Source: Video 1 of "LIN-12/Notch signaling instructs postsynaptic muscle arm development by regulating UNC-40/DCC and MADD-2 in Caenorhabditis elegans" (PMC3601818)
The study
The authors study the C. elegans egg-laying circuit, in which motor neurons (HSN, VC4/5) synapse on type 2 vulval muscles (vm2) but not type 1 (vm1). They ask how the muscle side of these synapses, thin extensions called muscle arms, develops, and compare wild type with mutants.

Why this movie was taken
It is the wild-type reference for calcium imaging. A behaving adult, about 24 h after the L4 stage, lies between an agar chunk and a coverslip; the control strain also carries lite-1, making it insensitive to blue light. The vulval muscles express GCaMP3 (calcium sensor) and mCherry (calcium-insensitive reference) from the unc-103e promoter. Single panel after a title card: colour gives the GCaMP3/mCherry ratio from 0 (dark blue, low calcium) to 1.2 (red, high), modulated by signal intensity. Confocal slices 18 µm thick, recorded at 20 frames per second; stage and focus moved by hand. Anterior is left; the animal moves left. No clock or scale bar is visible in the frames supplied.

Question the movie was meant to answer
When and where does calcium change in the vulval muscles of a behaving animal, and how does this relate to muscle movement and egg laying?

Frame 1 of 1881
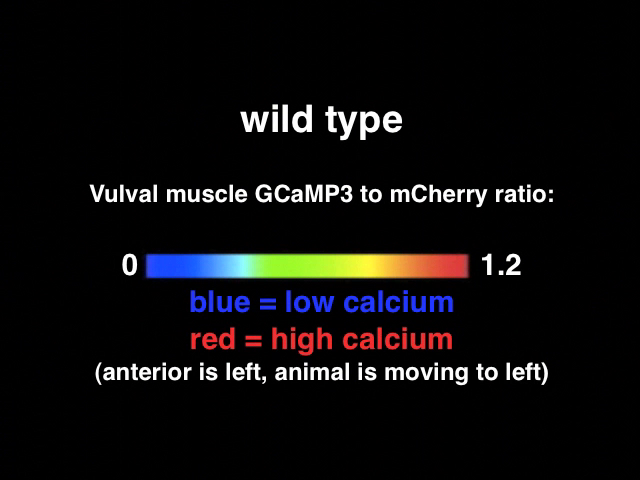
The egg-laying apparatus of an adult hermaphrodite is a small neuromuscular valve. Four vm1 and four vm2 muscle cells are arranged in anterior and posterior groups around the vulva, and their contraction pulls its lips apart so that an egg can leave the uterus. HSN and VC4/5 synapse on vm2, whose muscle arms reach toward the motor axons. The vm1 cells lack these synapses but receive the locomotor neurons VA7 and VB6 (PMC5142809). Gap junctions join vm1 to vm2, yet vm1 often fires alone, and the anterior and posterior groups are reported to be linked only by HSN synapses shared between their muscle arms (PMC6363226). HSN serotonin is known to raise muscle excitability, and egg laying normally comes in brief active bouts separated by long quiet periods of about 20 minutes.

Contraction is triggered by calcium entering the cytosol, which brightens GCaMP3. Dividing by mCherry helps separate a real calcium rise from muscle simply moving or thickening. The experiment can therefore test whether calcium rises stay local to some muscles or engage both groups together, and whether weak twitches differ from the strong, coordinated contractions that expel eggs.

No tissue is visible yet: this frame is only the wild-type title card and ratio scale (0 to 1.2). Resting calcium, behavioural state and the presence of eggs remain unknown.

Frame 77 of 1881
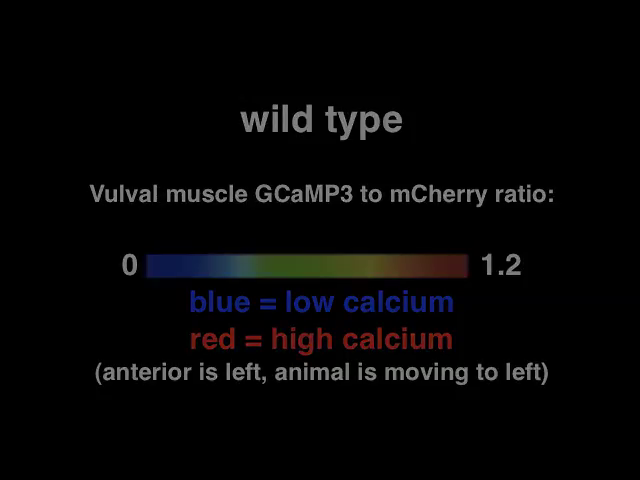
The vulval muscles have still not come into view, so this interval says nothing about their calcium or contraction. Only the title card is fading out, and its dimming is an editing transition rather than a fall in the GCaMP3/mCherry ratio. Whether the animal is in a quiet period or an active egg-laying bout remains unknown.

The first frames of tissue will matter because they set the baseline. In a quiet circuit, the muscles would be expected to hold cytosolic calcium low, with pumps and exchangers clearing it between inputs, and so show a low ratio with at most brief twitches. A ratio that starts high in both the anterior and posterior groups would instead suggest that recording began during, or just after, strong motor drive. Neither state can be inferred yet.

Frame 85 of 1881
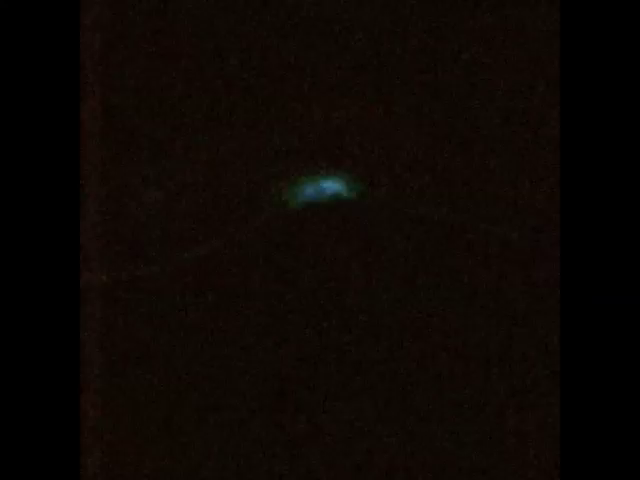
The vulval muscles are now in view and appear to be at rest, with low cytosolic calcium. The GCaMP3/mCherry ratio sits toward the bottom of the scale through most of the muscle mass, in both its anterior and posterior parts, and no hot spot marks a local twitch. This favours the quiet state over recent strong motor drive, although these first frames span too little time to exclude brief twitches. Pumps and exchangers are probably clearing calcium faster than it enters, leaving too little to drive strong contraction.

The posterior part looks brighter at a similarly low ratio, so it probably contains more sensor or lies in better focus, rather than being more active. The slightly higher ratio at the dim margin is unreliable where signal is weak, and overall brightening here is probably the video's fade-in. The vm1 and vm2 cells cannot be separated yet, and neither vulval opening nor an egg is visible.

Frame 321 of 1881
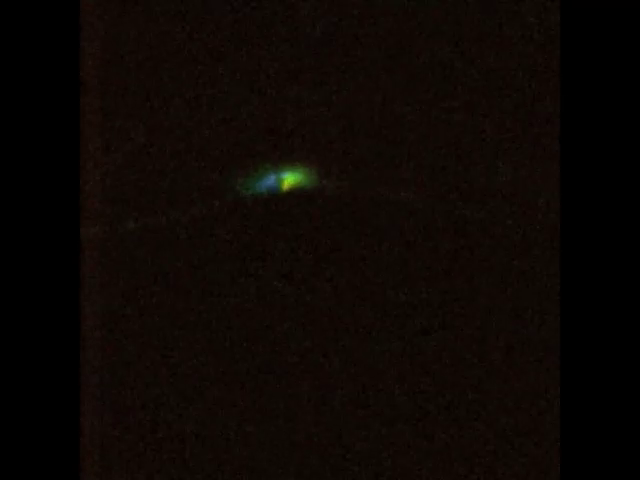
The posterior vulval muscles have switched from rest to a local calcium transient, while the anterior group stays quiet. Both groups held a low ratio while the animal's bending carried them through different postures. From about frame 245 the ratio rose in the posterior group within roughly half a second, most strongly at its end beside the vulval gap, and it is still raised now, just past its peak. Because mCherry corrects for movement and thickness, this is probably real calcium entry, perhaps through voltage-gated channels after motor input or the muscle's own excitability.

The confinement to one side fits reports that the two groups are not directly coupled (PMC6363226), so excitation of one need not reach the other. The peak near the vulval lips would suit vm1, whose tips are brightest during twitches in other work and which receive locomotor input (PMC5142809), but vm1 and vm2 cannot be separated here.

The gap between the groups was already visible at low calcium, so it is not evidence of opening. With no egg visible, this is probably a weak twitch rather than an egg-laying contraction.

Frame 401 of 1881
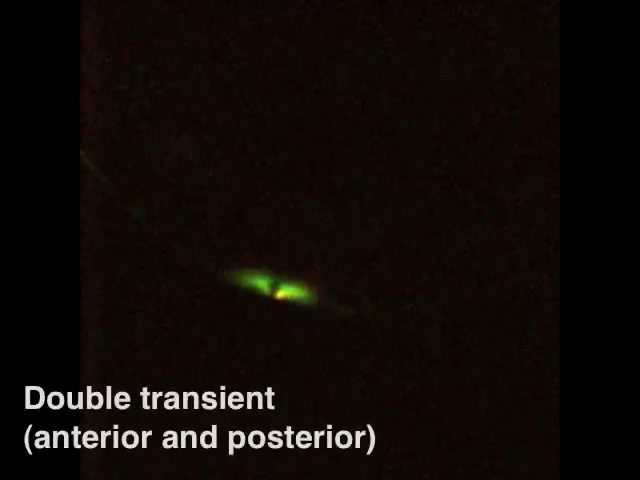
The vulval muscles have moved from one-sided activity to engaging both groups. The first posterior transient subsided, its ratio falling almost to resting level by frame 361, so pumps and exchangers probably cleared calcium once entry slowed. The posterior group then fired again by frame 374, alone at first. The anterior group was still low at frame 388, but by frame 401 it had risen through most of its visible length, while the posterior ratio climbed further and peaked beside the vulval gap. The movie's own label calls this a double transient.

The posterior lead, followed by abrupt anterior recruitment, would fit stronger motor input reaching both groups, with the anterior one slower to reach threshold. HSN synapses on the muscle arms of both sides could provide it. Direct spread from the posterior group is less likely, because gap junctions are known within each group but the two groups are reported not to be joined to each other (PMC6363226). Either way, the anterior muscles are excitable and their earlier silence was not an inability to respond.

No egg or clear widening of the gap is visible, so joint activation has not yet been accompanied by egg release.

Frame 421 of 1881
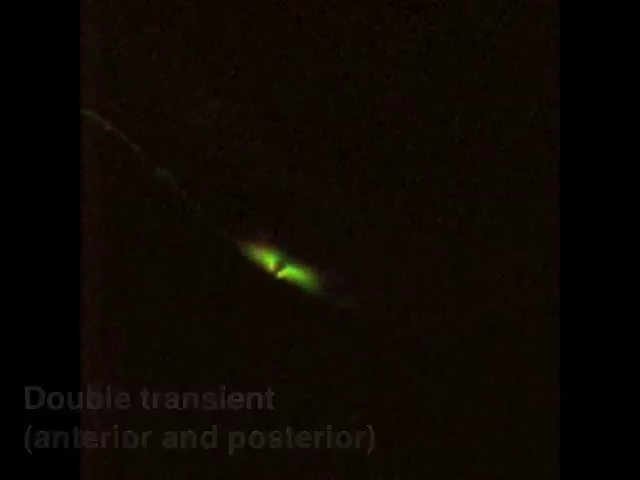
Both vulval muscle groups are now sharing a sustained calcium transient, and their levels are converging. The anterior group kept rising: its ratio, lower than the posterior group's at frame 401, is now similarly raised along much of its length and highest toward the vulval gap. Meanwhile the posterior hot spot beside the gap has softened to a moderately high ratio, although the rest of that group remains active. Calcium entry at the posterior peak has probably slowed, letting diffusion and pumps lower it, while the later-starting anterior group is still near its maximum. This staggered timing fits either explanation for the posterior lead.

Each group peaks beside the vulval lips, perhaps because calcium entry is concentrated there. The muscles swing with body bending but do not clearly shorten, the gap stays narrow and no egg appears. Calcium in both groups has therefore not yet produced visible opening; contraction may be too weak or incompletely coordinated.

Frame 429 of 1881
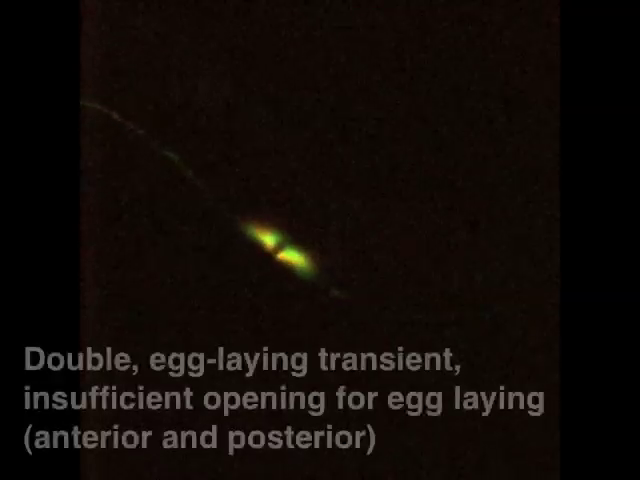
Both vulval muscle groups are taking up calcium again before the previous transient has cleared, so the new rise builds on an already raised level. In roughly 0.3 s, the ratio climbs from moderate to high in the anterior and posterior groups. It is strongest in the parts flanking the vulval gap and also raised along much of each group. Unlike the earlier posterior-led recruitment, neither group clearly leads. A shared motor volley, probably from HSN or VC onto the vm2 muscle arms of both sides, would fit best, and gap junctions within each group could then help involve vm1. The anterior group was therefore not near its maximum at frame 421, as I suggested.

The authors' label now calls this an egg-laying transient with insufficient opening. The gap remains narrow and no egg appears, so strong calcium in both groups does not ensure release. Force may still be lagging behind calcium, or may be too small or too brief to part the lips.

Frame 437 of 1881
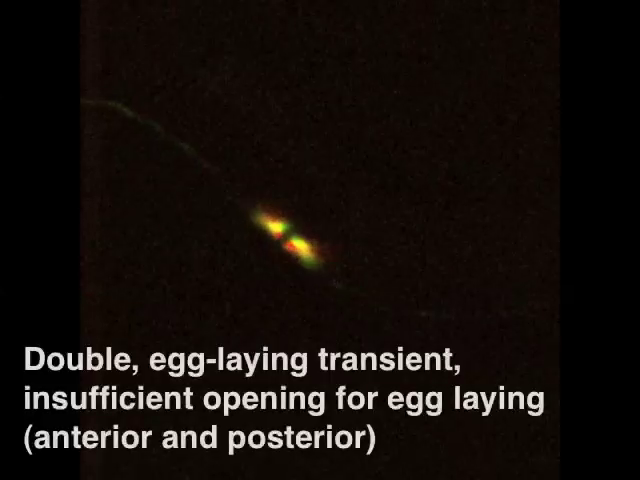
Calcium in both vulval muscle groups is still climbing, so entry through the muscle membrane continues to outpace clearance. Over about 0.3 s the ratio rises from high to very high through the bulk of both groups. Near-maximal spots appear beside the vulval gap by frame 432, then intensify in both, while the posterior group's far end stays lower. Because these peaks sit on opposite faces of the gap, a simple motion offset between GCaMP3 and mCherry is unlikely to explain them.

The near-synchronous rise supports joint recruitment by shared HSN or VC drive, although neither neuron is seen. The gradient toward the lips suggests calcium enters or persists most where the muscles attach there, possibly in vm1, with enough spread to involve vm2 as well; the cells remain unresolved.

The groups may be slightly more compact and the gap slightly wider, but no clear opening or egg is visible yet. This even stronger calcium rise still has little mechanical result, in keeping with the authors' label.

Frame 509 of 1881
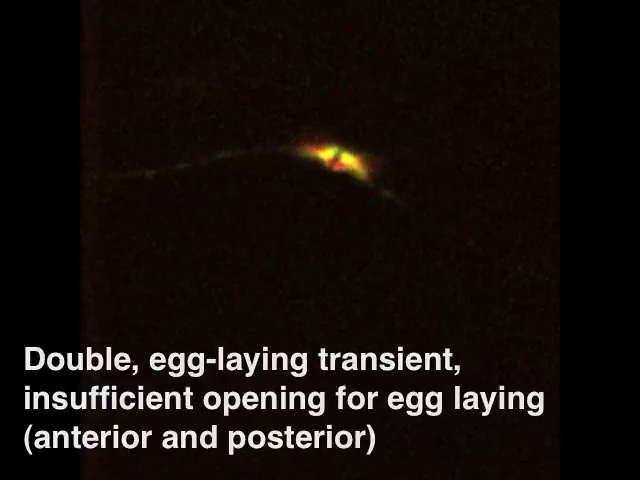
Both vulval muscle groups reached the top of their calcium response together and have begun to recover. The GCaMP3/mCherry ratio became near-maximal through most of both groups by frame 461, stayed there until about frame 485 (roughly 0.8 s), then fell in both by frame 497. It is still well above rest, so clearance probably now exceeds entry as drive wanes or calcium channels close. The near-parallel rise and fall suggest one drive shared by both sides, most likely HSN or VC acting on the muscle arms.

The brightest spot in each group reads lower than its surroundings at the peak. Signal probably saturates there, so it need not mean less calcium.

The muscles did part the lips, but only partly. From frame 441 the gap widened to about twice its earlier width, was widest near frame 457, and had narrowed again by 485 while calcium was still near its maximum. Opening therefore fell back before calcium did, and more calcium did not bring more opening. No egg has emerged. Force, its direction, body posture or the egg's position may have been limiting, in keeping with the authors' label of insufficient opening.

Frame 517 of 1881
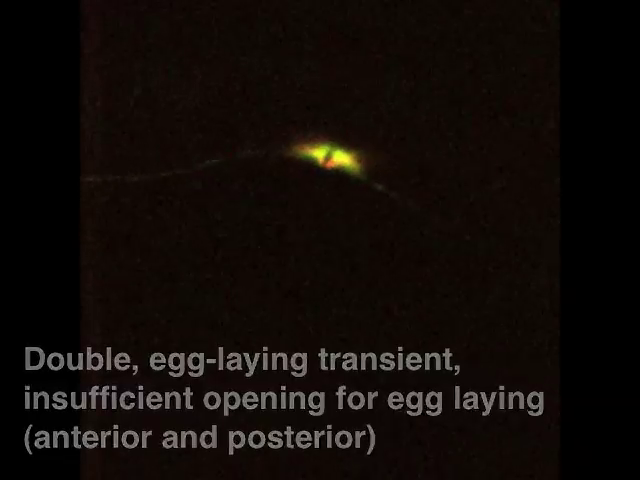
Both vulval muscle groups are still recovering, but slowly. Over about 0.3 s the GCaMP3/mCherry ratio stays moderately high through the bulk of each group, while the remaining highest-ratio areas, a spot beside the vulval gap and the outer end of the anterior group, shrink. Calcium clearance probably only slightly exceeds continuing entry. GCaMP3 also releases calcium slowly, so true cytosolic calcium may already be lower than the ratio suggests. Neither group fires again.

The spot by the gap is among the last places to lose its high ratio, so calcium may linger there. The change at the anterior end is less certain, because weak signal and motion can distort the ratio at a dim edge.

The gap remains a narrow slit and no egg emerges. Falling calcium makes delayed opening from this transient less likely, though muscle force can outlast the calcium peak.

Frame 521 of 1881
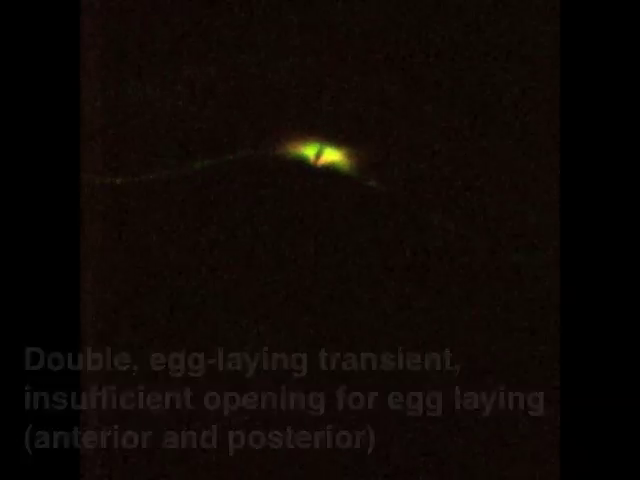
The vulval muscles are still in the slow recovery phase, with little change over about 0.1 s. The GCaMP3/mCherry ratio remains moderately high through both groups, and the hot spot beside the vulval gap has softened further without a new rise elsewhere. Calcium clearance therefore probably still slightly exceeds entry, although GCaMP3's slow calcium release could account for part of the lingering signal. So small a change at the spot could also come partly from motion, as the muscles shift with the body.

Both groups retain similar ratios, so neither is dropping out ahead of the other. The slit between them stays narrow and no egg appears, so this activation is ending without visible release. The label's fading is editing, not a change in the muscles: they remain well above rest, and a new input could still build on this residual calcium, as it did around frame 429.

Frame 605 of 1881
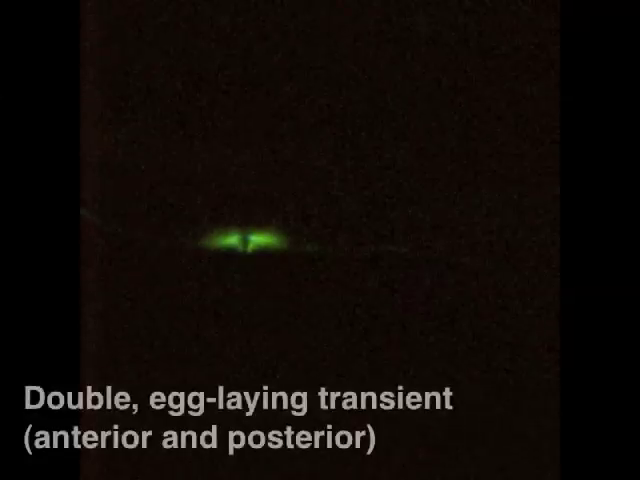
Both vulval muscle groups cleared most of their calcium over about 2.3 s, then began a new joint transient. The GCaMP3/mCherry ratio fell steadily from frame 521, reaching low values beside the vulval gap by frames 577 to 591, with the anterior group slightly lower. Clearance therefore outpaced entry long enough to bring the muscles close to rest. By frame 605, at most 0.5 s later, the ratio had climbed to a moderate level in both groups with no clear leader, so the muscles could be re-excited within seconds. Such repeated recruitment suits an active circuit state, probably with HSN or VC drive reaching both sides. The rise accompanies a straightening of the body, so locomotor phase may help time it; in other work vulval muscle transients are phased with body bends (PMC5142809).

Calcium did not linger at the lips as I suggested: those regions ended up lowest, although the dim outer ends are less reliable.

The authors now label an egg-laying transient, but the gap remains narrow and no egg is visible yet.

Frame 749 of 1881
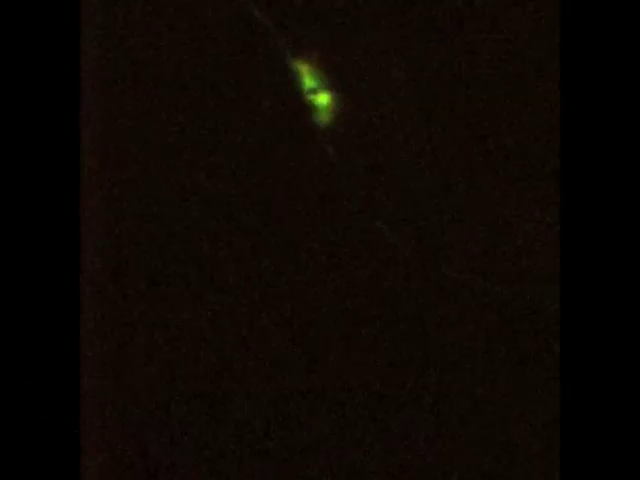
The vulval muscles have now converted a two-step calcium rise into a contraction that opens the vulva. Both groups climbed together to a moderately high ratio by frame 625. The anterior group then fell back until about frame 649 while the posterior one kept rising, with its highest ratio beside the gap. The anterior group rose again and caught up by about 669, and by frame 693 both were near-maximal. This dip on one side shows that the groups are not locked together electrically, and suggests that a second, stronger drive was needed.

Both groups then drew back from the gap as compact masses, stretching it to four or five times its closed width at frame 701, as actomyosin force should. By frame 705, about 0.1 s later, most of the opening had gone although calcium was still near its peak; the ratio fell only afterwards and is now moderate. Closure this sudden, ahead of the calcium fall, fits lips springing back once an egg has passed better than relaxation through calcium clearance.

The earlier transient also reached near-maximal ratios with about half this opening, so peak calcium alone does not predict success, although values beyond the top of the scale cannot be compared. Fuller vm1 and vm2 recruitment, or an egg positioned to pass, may have made the difference.

Eggs are unlabelled, so my earlier remarks that none appeared were weak evidence; release here fits the authors' label but is inferred from the opening.

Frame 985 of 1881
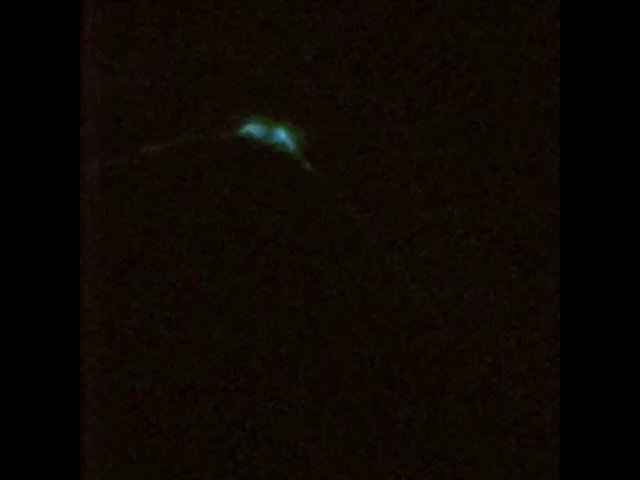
Both vulval muscle groups have finished relaxing and returned to a resting calcium state, with no clear further activation. Their GCaMP3/mCherry ratio drops together from moderate to low within about 1.3 s (by frame 788), apart from a slower tail at the anterior group's dim outer end, then stays low for roughly 6.5 s. The fall from peak to near rest takes about as long as it did after the transient that failed to open the vulva, so clearance, probably by pumps and exchangers, looks similar whatever the mechanical outcome. The groups remain elongated with only a narrow gap between them, as expected of a closed vulva.

The body bends and partly straightens, near frame 906 for example, without a clear calcium transient. Posture alone is therefore not sufficient to excite the muscles, although it could still gate motor input.

After the failed opening the muscles refired within seconds; this longer silence may mean that HSN or VC drive has waned, or that release reduced the stimulus to contract. In other work, passing eggs excite the uv1 cells, whose tyramine inhibits HSN (PMC5142809), which would fit if an egg was laid. Brief twitches could have been missed, and the bout may not be over.

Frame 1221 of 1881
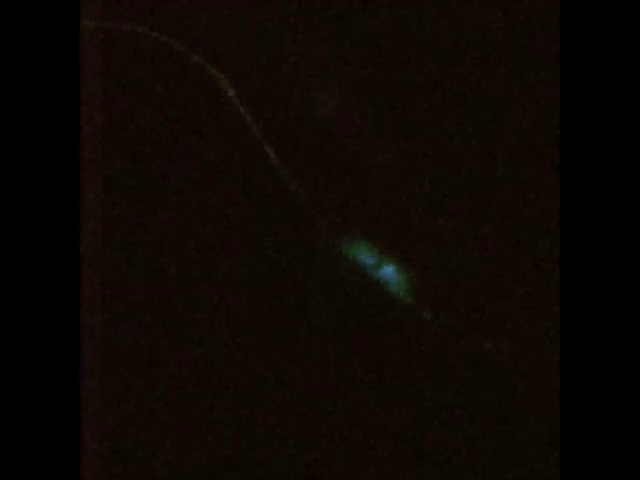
The vulval muscles stay almost silent for roughly another 8 s, bringing the quiet since they relaxed to about 14 s. The GCaMP3/mCherry ratio remains low in both groups and the gap stays narrow. The one hint of activity is a slight posterior rise near frame 1113 that lasts about half a second, which may be a very weak twitch. Strong joint transients took seconds to clear earlier, so another one is unlikely to have been missed.

The animal keeps bending and changing position, so the body-wall motor system is active while the egg-laying muscles are not. Locomotor input to vm1, if present here, is evidently not enough by itself to drive a strong transient. This strengthens the idea that HSN or VC drive has waned, or that muscle excitability has fallen, though muscle calcium alone cannot say which.

The thin process running along the body on both sides of the vulva is probably a ventral cord neurite expressing the reporters. Its higher ratio is too dim to count as activity.

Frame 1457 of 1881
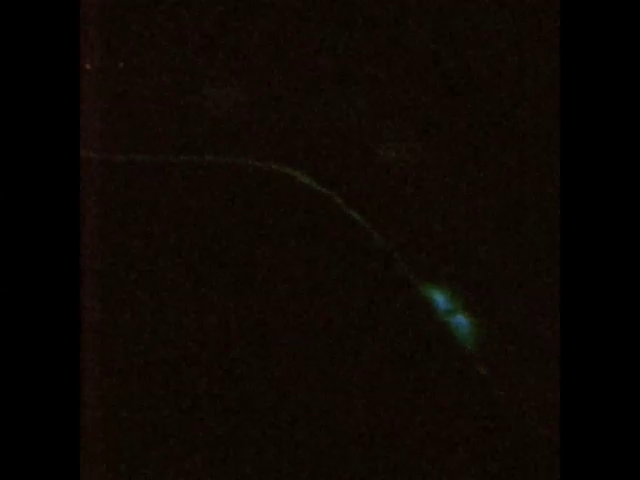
The vulval muscles break about 15 s of near silence with a weak, posterior-first calcium transient, then return to rest. From about frame 1249 the GCaMP3/mCherry ratio rises slightly through the bulk of the posterior group. The anterior group follows within about half a second, and by frames 1269 to 1281 both sit at a similar low-to-moderate level. Both have fallen by about frame 1297, so the whole event lasts about 1.6 s, too long for single-frame flicker.

The vulval gap does not open, so this is probably a twitch without useful force. It is far weaker than the labelled transients, and the authors give it no label. A small HSN or VC input, or locomotor input to vm1 (PMC5142809), would fit. The anterior response is as small as the posterior one, so joint involvement does not require strong posterior activity first.

The muscles therefore remain excitable, so the quiet I attributed partly to reduced excitability cannot mean complete loss of it. Later bending brings no new transient, so bending alone still does not explain activation.

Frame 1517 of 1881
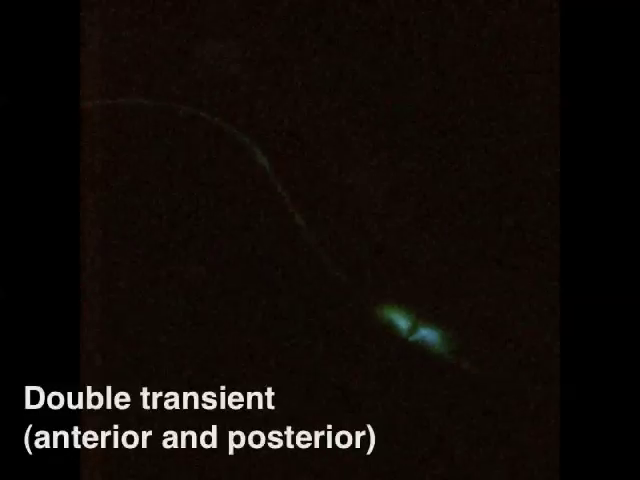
The vulval muscles are starting a new calcium transient after the long quiet period, with the anterior group slightly ahead. The GCaMP3/mCherry ratio stays low for most of these 2 s, then rises in the bulk of the anterior group by frame 1517, while the posterior group has barely begun to follow. It remains far below the levels of the egg-laying transients, and the authors now label a double transient.

This small anterior lead reverses the first double transient, in which the posterior group fired first, so neither side has to start. A modest HSN or VC input reaching both sides, with the anterior muscles nearer threshold, would fit, as would local input favouring that side.

The slit between the groups became more distinct as the body bent, before the ratio rose, so posture or focus probably explains it better than contraction. The muscles neither shorten clearly nor pull apart, so the vulva shows no functional opening yet.

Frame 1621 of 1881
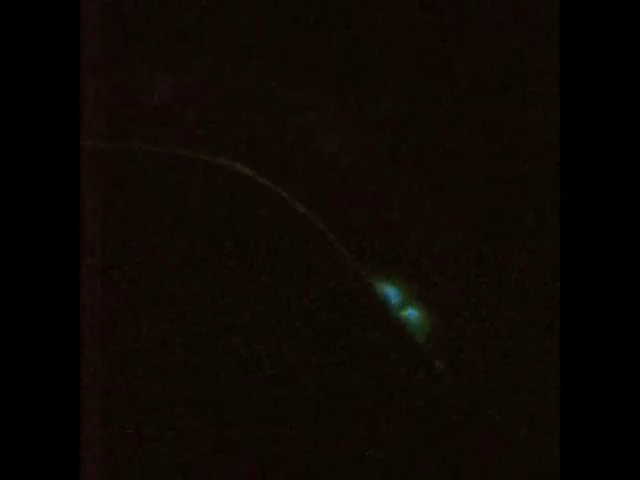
Both vulval muscle groups complete a joint calcium transient and return nearly to rest without opening the vulva. Their GCaMP3/mCherry ratio draws level as it rises, reaching moderate by frame 1534 and high by 1552, peaking on both faces of the gap. Unlike the egg-laying transients, it never becomes near-maximal through the bulk of both groups, and the gap never widens.

Recovery is uneven. The anterior group is already falling by 1569 and largely low by 1586, while the posterior group peaks near 1569, stays high beside the gap and keeps a small residue there at 1621. Calcium entry probably lasts longer in the posterior group. Separate time courses on the two sides are expected if they share motor input but are not directly coupled (PMC6363226).

Peaks near the lips would suit activity weighted toward vm1, with vm2 less engaged, but the cells are unresolved. The groups never pull apart, so joint timing alone is not enough for opening; how far calcium spreads through each group may matter too.

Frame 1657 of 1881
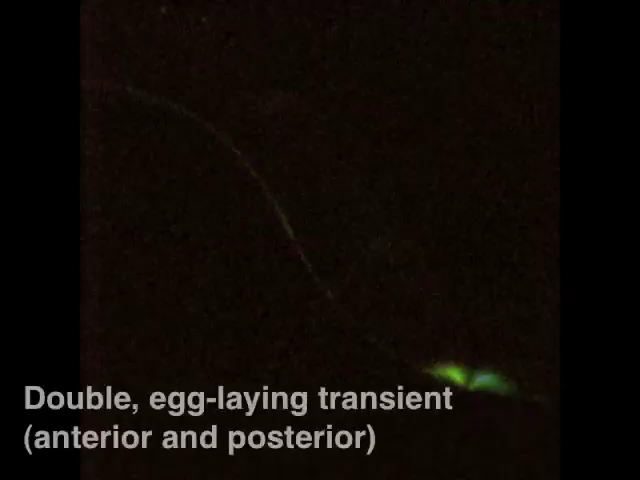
The anterior vulval muscles start a new calcium transient, this time clearly ahead of the posterior group. Both groups first clear the last of the previous transient and sit at a low GCaMP3/mCherry ratio by frame 1633. The anterior ratio then begins rising around frames 1639 to 1645 and reaches a moderate level through most of that group by 1657. The posterior core is still low, with only a slight rise near its edges. With earlier starts led by the posterior group, by neither, or only slightly by the anterior one, the posterior group is not a fixed pacemaker.

Motor input may have favoured the anterior side. Alternatively, the posterior muscles, which stayed active longer last time, may be less ready to refire, perhaps because their calcium channels are still inactivated.

The body reorients around the vulva just before the rise, so posture may gate the input, though similar bending often passed without activity. The authors label this an egg-laying transient, but the gap is still narrow and the muscles have not pulled apart.

